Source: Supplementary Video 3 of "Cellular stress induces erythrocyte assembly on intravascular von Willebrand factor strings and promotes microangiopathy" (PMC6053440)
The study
The authors stress human erythrocytes, perfuse them through microfluidic channels coated with von Willebrand factor (VWF) or lined with human endothelial cells, and examine how the cells interact with the surface under flow.

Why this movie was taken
It is one of four matched conditions (unstressed or stressed erythrocytes, over unstimulated or histamine-stimulated endothelium; histamine triggers VWF release). Here erythrocytes pre-incubated 6 h in hypertonic solution (label 880 mOsm; paper text 850 mosm) flow over a HUVEC layer. The label does not mention histamine; that this layer is unstimulated comes from the supplement's numbering. Single greyscale panel, label-free reflection interference contrast microscopy (RICM), which views cells close to the channel surface; no fluorescent marker. Shear is 1.5 dyne/cm²; the label and legend give 10 minutes of flow. Each exposure is 180 ms, so moving cells may be smeared or doubled. The printed clock runs from 0 to 19.450, presumably seconds, over 47 frames. Scale bar 20 µm.

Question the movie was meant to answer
How do stressed erythrocytes behave at the surface of unstimulated endothelial cells under flow?

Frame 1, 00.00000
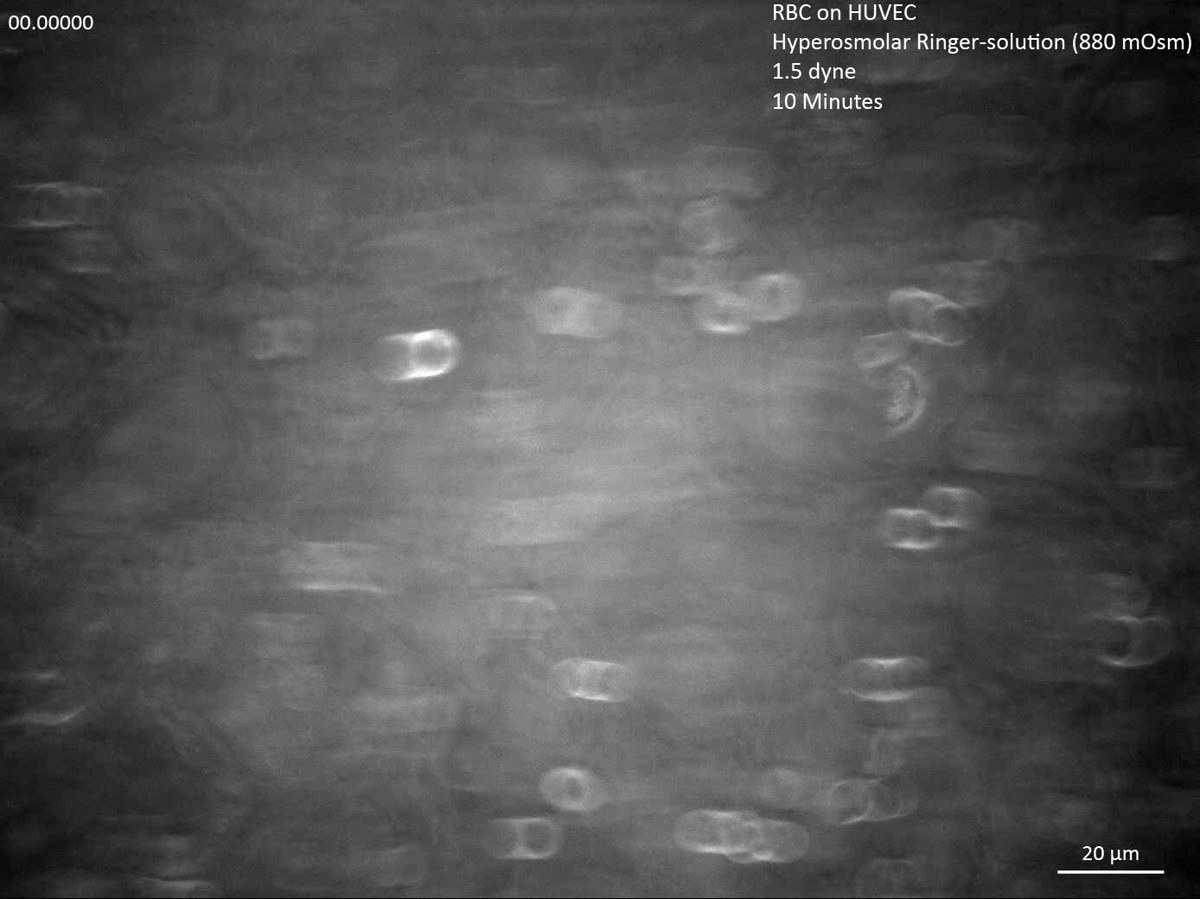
The system is a small artificial vessel wall: human erythrocytes carried by shear flow over a living endothelial (HUVEC) monolayer. Healthy erythrocytes are deformable biconcave discs that normally slide past quiescent endothelium without sticking, kept off by negatively charged glycocalyx on both surfaces. Hours in hypertonic medium draw out water, stiffen the cells and, in other work, raise calcium and expose phosphatidylserine, a possible adhesive ligand. Endothelial VWF stays largely stored in Weibel-Palade bodies until a stimulus such as histamine releases it. With no stimulus here, the movie asks whether the erythrocyte change alone is enough for them to slow or attach.

At this moment many erythrocytes are travelling close to the endothelium. Most appear stretched or doubled along one axis, showing that they moved during the 180 ms exposure. Offsets of roughly 5–10 µm imply some 30–60 µm/s, well below the hundreds of µm/s expected a few micrometres above the wall at this shear, so drag from the surface or brief contacts are possible. Broad faint streaks are probably faster cells farther out. One granular, crescent-edged cell is resolved without doubling and may be attached, although its identity is uncertain. A single frame cannot establish adhesion; persistence in place will.

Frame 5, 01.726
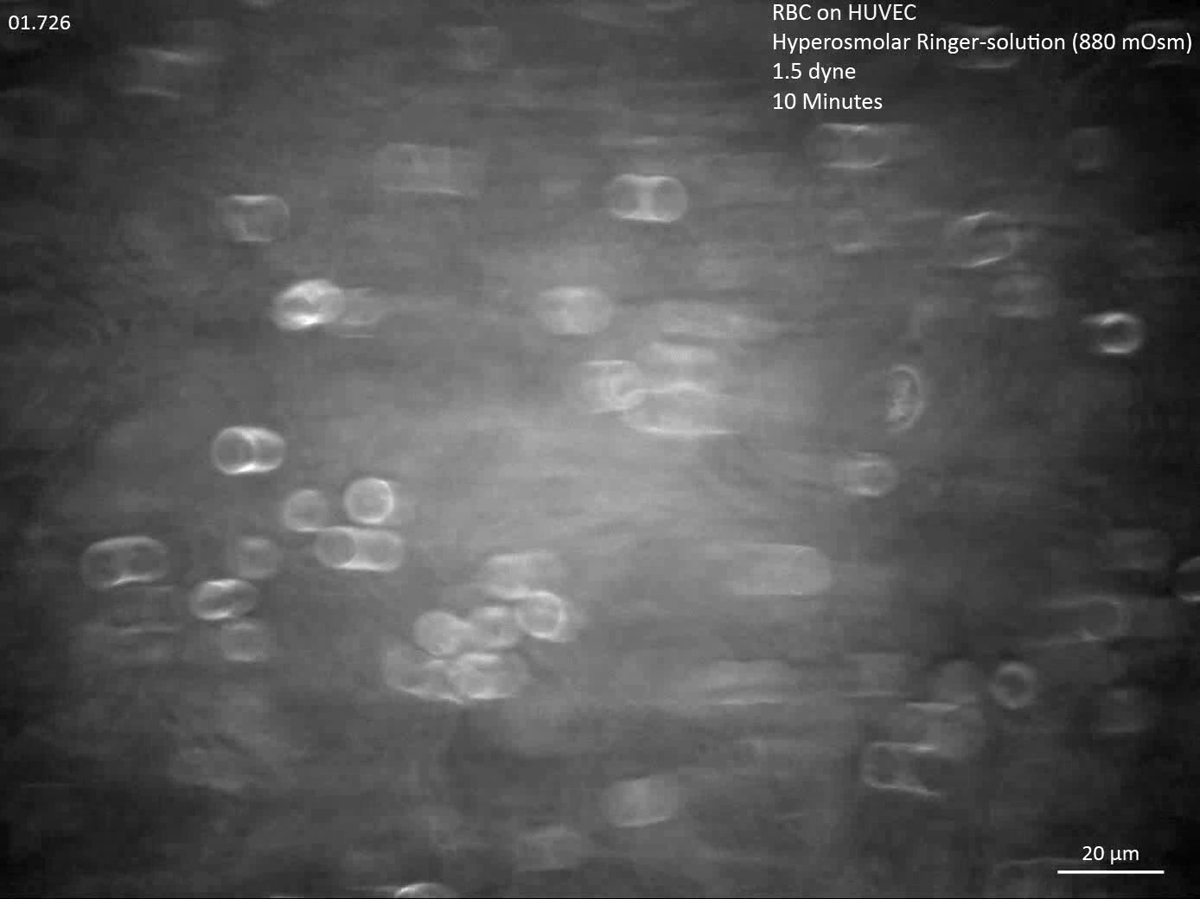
The endothelium is letting nearly all of these stressed erythrocytes pass, although they travel slowly along its surface. Over 1.7 s the near-wall population turns over: the cells seen at the start have left their places, and only the granular, crescent-edged one stays put under shear. It measures about 13 by 8 µm, taller than the erythrocyte rings, and faint concentric interference contours circle it, as they do around domed endothelial cells elsewhere in the layer. I therefore read it as probably part of the raised endothelial surface, though a cell attached there remains possible.

One bright erythrocyte can probably be followed downstream for about 130 µm, averaging roughly 75 µm/s, somewhat faster than my blur-based 30–60 µm/s. That is still slow for free transport at this shear, so the cell may be rolling, making brief weak contacts, or simply held back by hydrodynamic drag near the wall.

Near the lower downstream edge, sharp rings at 0.46 and 0.92 s lie within about 0.5 µm of each other, and the place is empty by 1.27 s. Either one erythrocyte paused there or a second stopped where the first had; the upstream blur on the later ring leans toward a newcomer. Both readings mean a brief stop at one spot, not lasting arrest. A loose group elsewhere lies close together, which crowding alone could produce.

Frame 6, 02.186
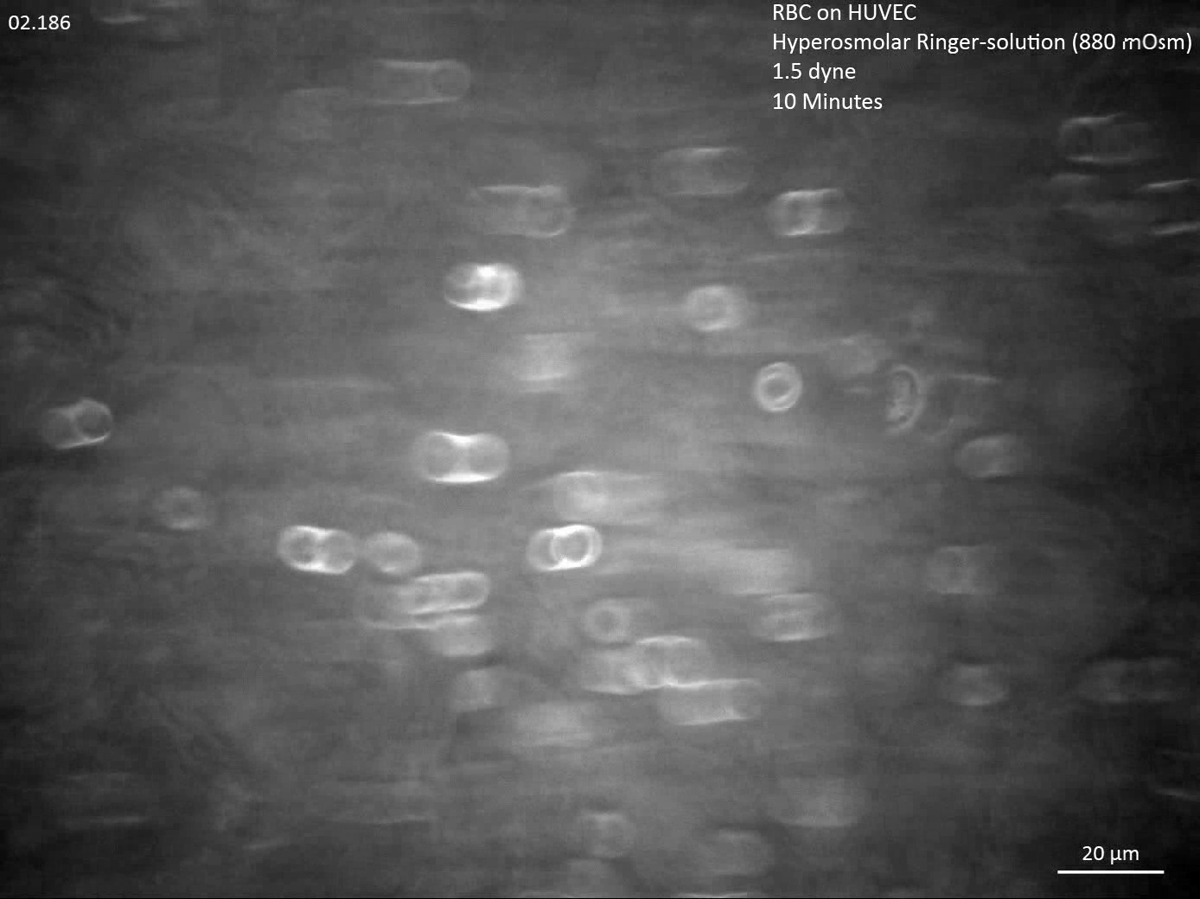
The stressed erythrocytes are still being carried over the endothelium rather than accumulating on it. In 0.46 s, the clearest matches move about 25–40 µm along nearly parallel paths, or roughly 55–90 µm/s. The loose group has moved downstream and rearranged, so it was not anchored and was more likely crowding than adhesion.

I earlier leaned on slowness as a hint of contact, but that evidence is weak: a thin disc lying flat against the wall, with its centre within about a micrometre of it, could move at a similar speed through hydrodynamics alone.

A better candidate for contact is a sharp, undoubled ring just upstream of the granular cell, where no erythrocyte sat before. It has evidently arrived from upstream and barely moved during the exposure, perhaps caught briefly by a weak bond or an uneven patch of endothelium. Whether it holds is unknown. The granular cell remains fixed, and nearby erythrocytes have not been retained around it.

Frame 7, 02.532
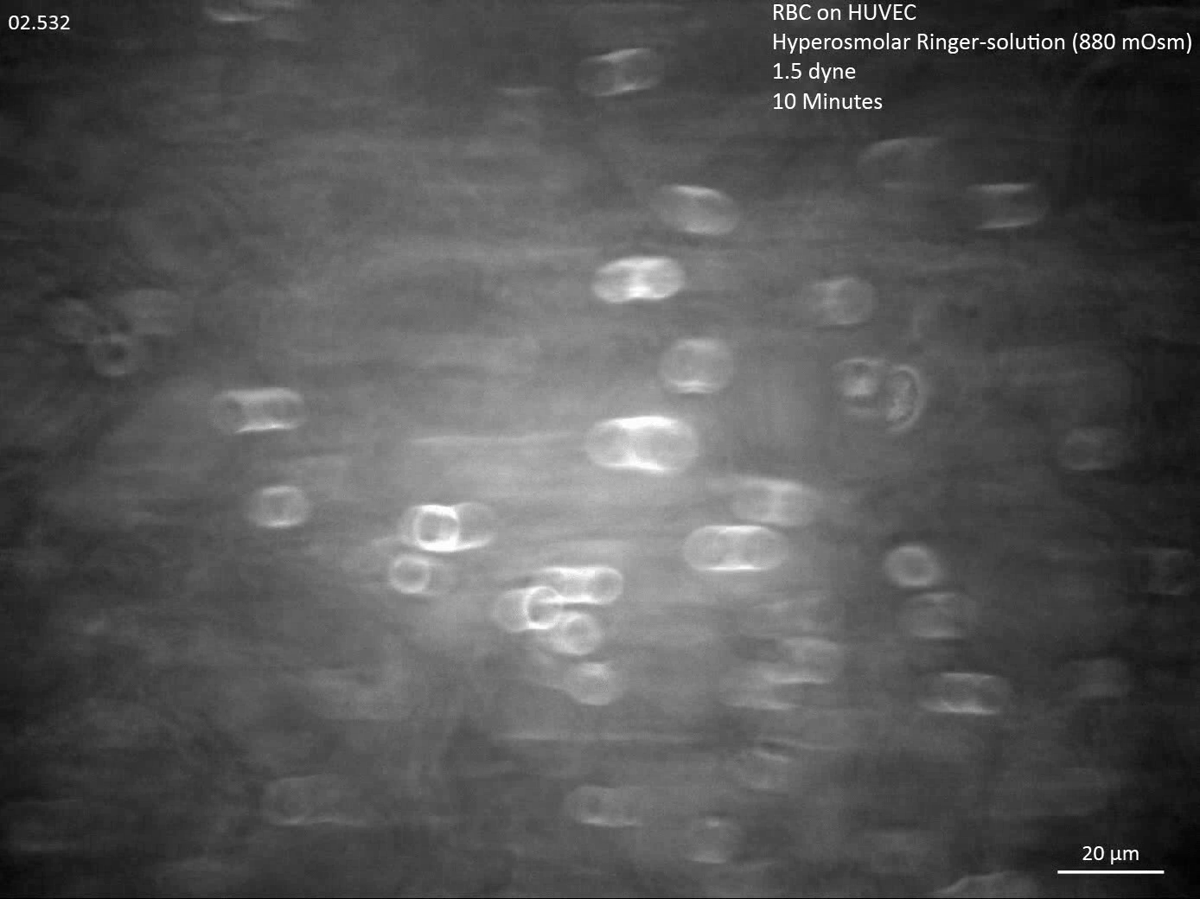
The stressed erythrocytes keep translocating over the endothelium, and the best candidate for capture has not held. The sharp ring seen upstream of the granular cell has left its spot. It most likely moved about 16 µm to become the cell now touching the granular cell's upstream side, an average near 45 µm/s against roughly 65–105 µm/s for most traceable neighbours. Steady travel at that speed should have smeared it by about 8 µm in one exposure, so its earlier sharpness suggests a brief pause and release. A short-lived bond or a bump in the monolayer could do this; the frames cannot say which.

The granular cell remains fixed. The new contact could be a first step toward capture or simply a collision with an obstacle, which the next frames should separate.

Elsewhere, erythrocytes bunch together but have each advanced some 20–25 µm, so crowding in transit explains them better than anchorage. The unstimulated layer still shows no clear retention of passing cells.

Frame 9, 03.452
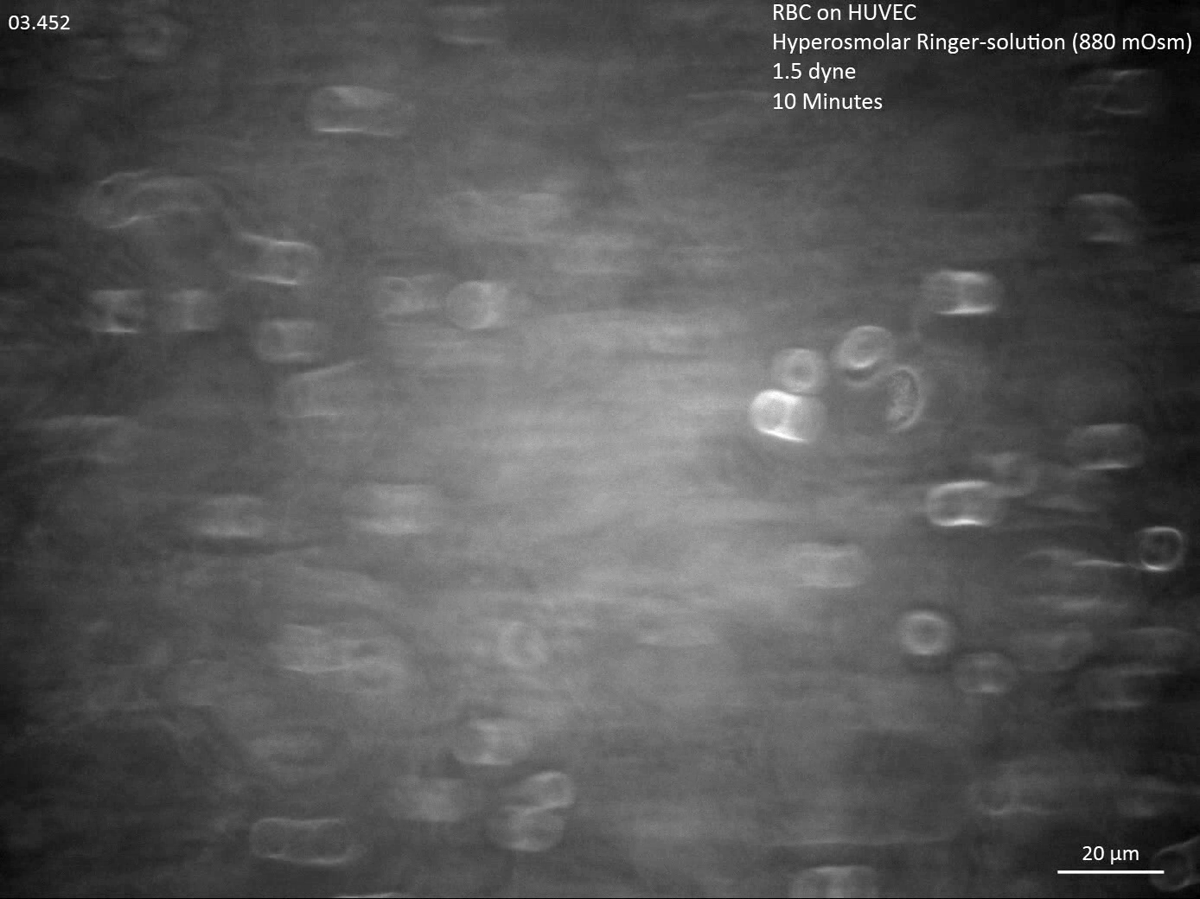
The stressed erythrocytes slow and bunch as they approach the granular cell, but none is shown to be captured. The erythrocyte touching it has gone, so that contact was a collision or a very brief hold. Three others have come up beside or behind it. By the likeliest matches, the two nearest were already slow, at about 30–40 µm/s, while a bright one behind closed in at roughly 110 µm/s; the leader now skirts the granular cell's flank.

One ring sits almost where a ring lay 0.46 s earlier, close to where the previous "pause" occurred. Its smaller, rounder outline suggests a different cell moving into the vacated place, although one cell held there cannot be excluded. Repeated slowing at one spot makes me favour a local feature over a chance bond: probably flow retarded ahead of the fixed cell or a raised endothelial cell body, perhaps a sticky patch.

Elsewhere the earlier loose group has cleared downstream, so the monolayer still releases what it slows.

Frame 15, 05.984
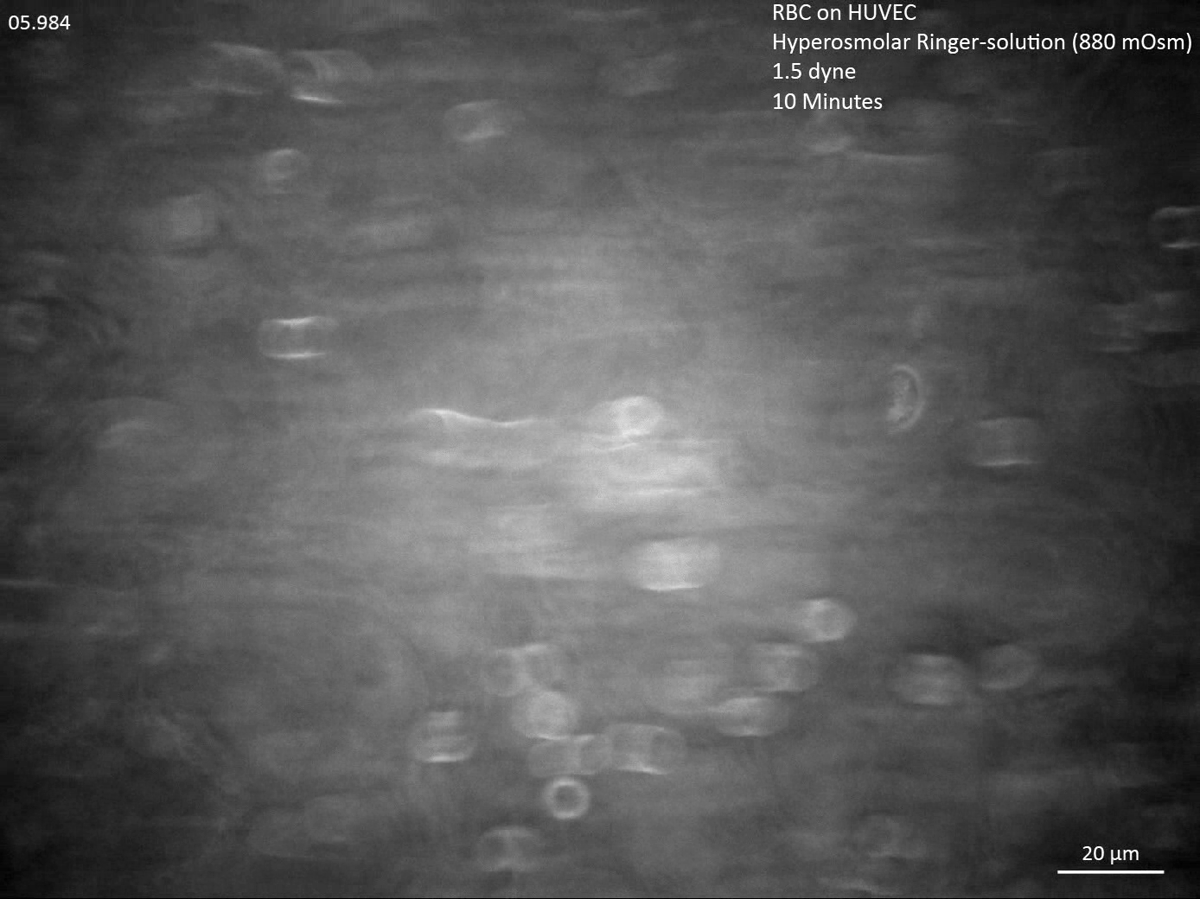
The stressed erythrocytes meet the fixed granular cell, slow against it and are let go; the unstimulated endothelium retains none. The three that had crowded there pressed briefly onto its upstream side, the bright one dropping from about 110 to 55 µm/s, then separated and moved on within about a second. A later erythrocyte reached its upstream face at about 45 µm/s and was gone by the next view, and a cluster of four then slid by on one flank. The granular cell now stands alone, so it acts as an obstacle with at most fleeting adhesion.

Two more erythrocytes passed its other flank without stopping. The likeliest track for the second falls from about 90 to 70 µm/s, which fits local flow disturbance better than a sticky patch.

Away from this obstacle, a very sharp ring appeared at 4.7 s near the lower downstream edge, in line along the flow with the brief stops there at 0.46–0.92 s, and left within half a second. A place where erythrocytes repeatedly pause points to relief or stickiness of the endothelium there.

The bunch in the lower mid-layer has been replenished by different cells. A wavy streak may be an erythrocyte changing tilt as it moves; tumbling would suit a stiffened cell, but stiffness is not measured here.

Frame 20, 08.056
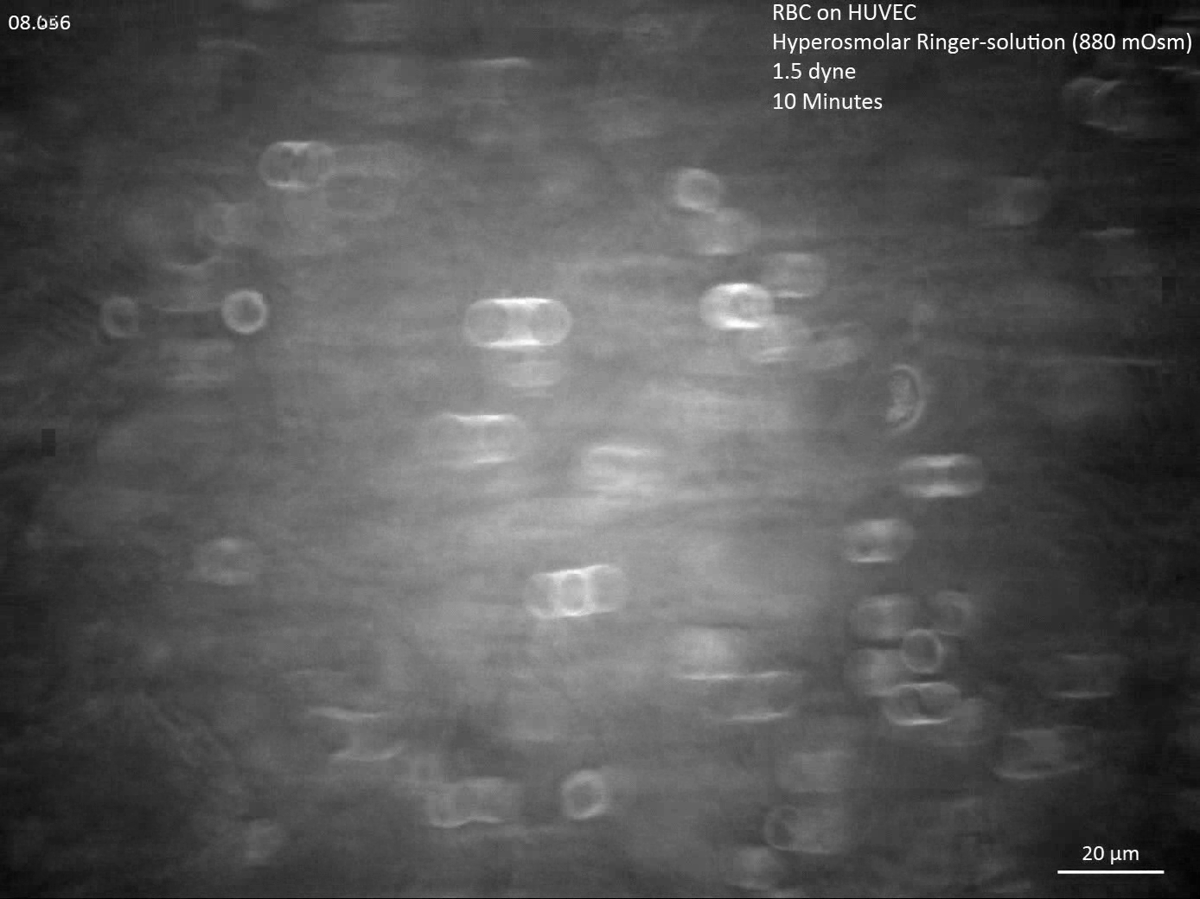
The stressed erythrocytes are still reaching the endothelial surface without being held there. The granular cell stays fixed, but two erythrocytes meeting its side again show it acting as an obstacle. By the likeliest match, one slows from about 90 to 40 µm/s as it reaches the granular cell, and both are gone within half a second. Such brief slowing fits disturbed flow or a weak contact that shear easily breaks.

Away from it, traceable cells cover about 80–130 µm/s, including two bright ones followed over successive positions. A ring near the earlier lower ring's place is a newcomer; that spot emptied in between, so this is not arrest. My first blur-based speeds were too low: tracked cells outrun what their doubled outlines imply.

Erythrocyte stress alone therefore gives brief stops but no lasting capture over these 8 s, probably because the unstimulated endothelium presents too little ligand, such as surface VWF. The movie cannot show VWF, and the layer's glycocalyx could also keep contacts brief.

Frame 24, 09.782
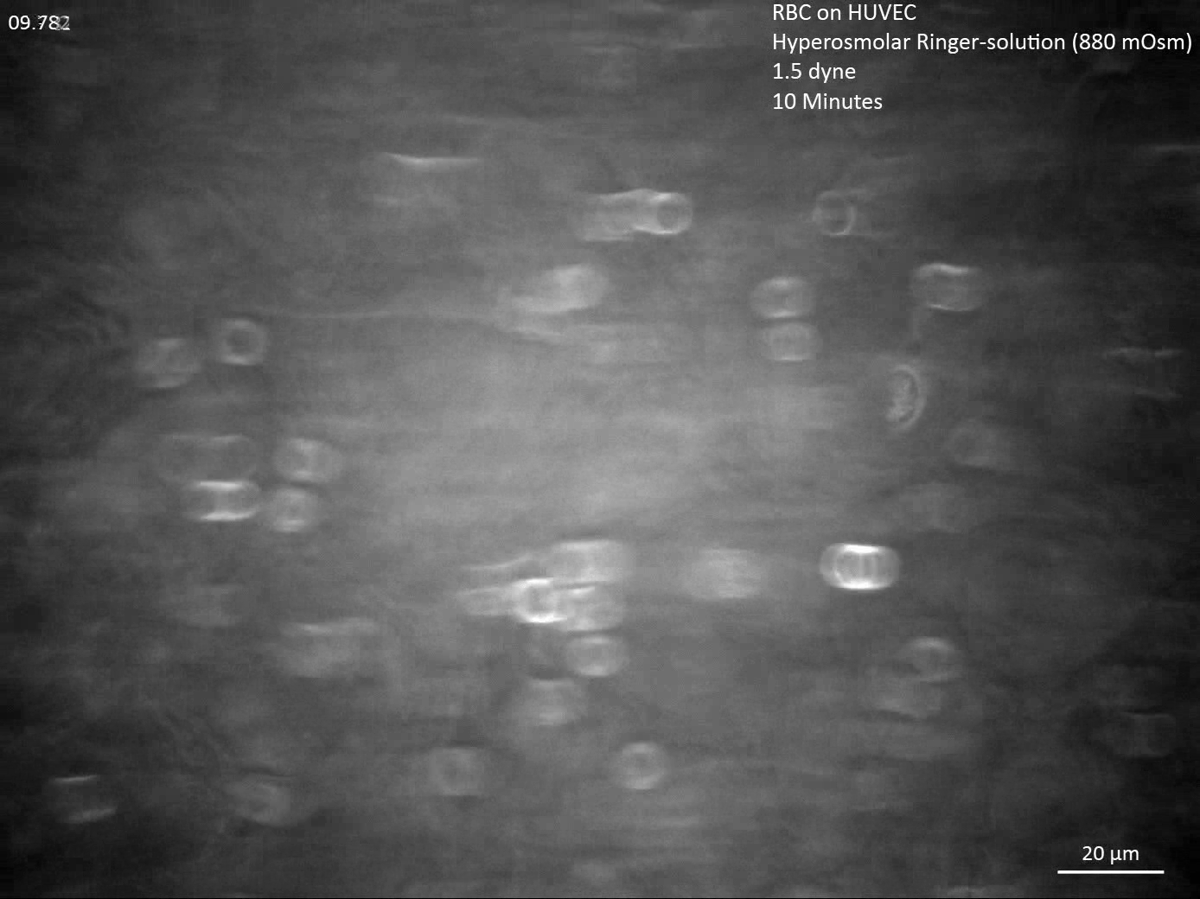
The stressed erythrocytes keep travelling over the unstimulated endothelium, and brief contact still does not become capture. A bright erythrocyte that entered upstream can be followed for about 120 µm in 1.3 s, roughly 85–105 µm/s, with no stop. Its steady progress argues against repeated strong bonds along that path.

At the granular cell, the likeliest track of one erythrocyte slows from about 40 to 25 µm/s and presses against its upstream face, then is gone within half a second. Obstruction, with at most a weak bond, remains the better reading. Near the lower downstream edge another erythrocyte appeared as a round, unsmeared ring at 8.86 s on the line where cells had stopped before, and it too left within half a second.

Several erythrocytes bunch again near mid-layer, but most advance at roughly 60 µm/s, and one just beside the bunch at about 40. Different speeds probably let followers catch up, whether set by distance from the wall or fleeting contacts. Some have sharp leading outlines and upstream tails about 10 µm long; slowing or tilting during the exposure explains these more simply than membrane tethers.

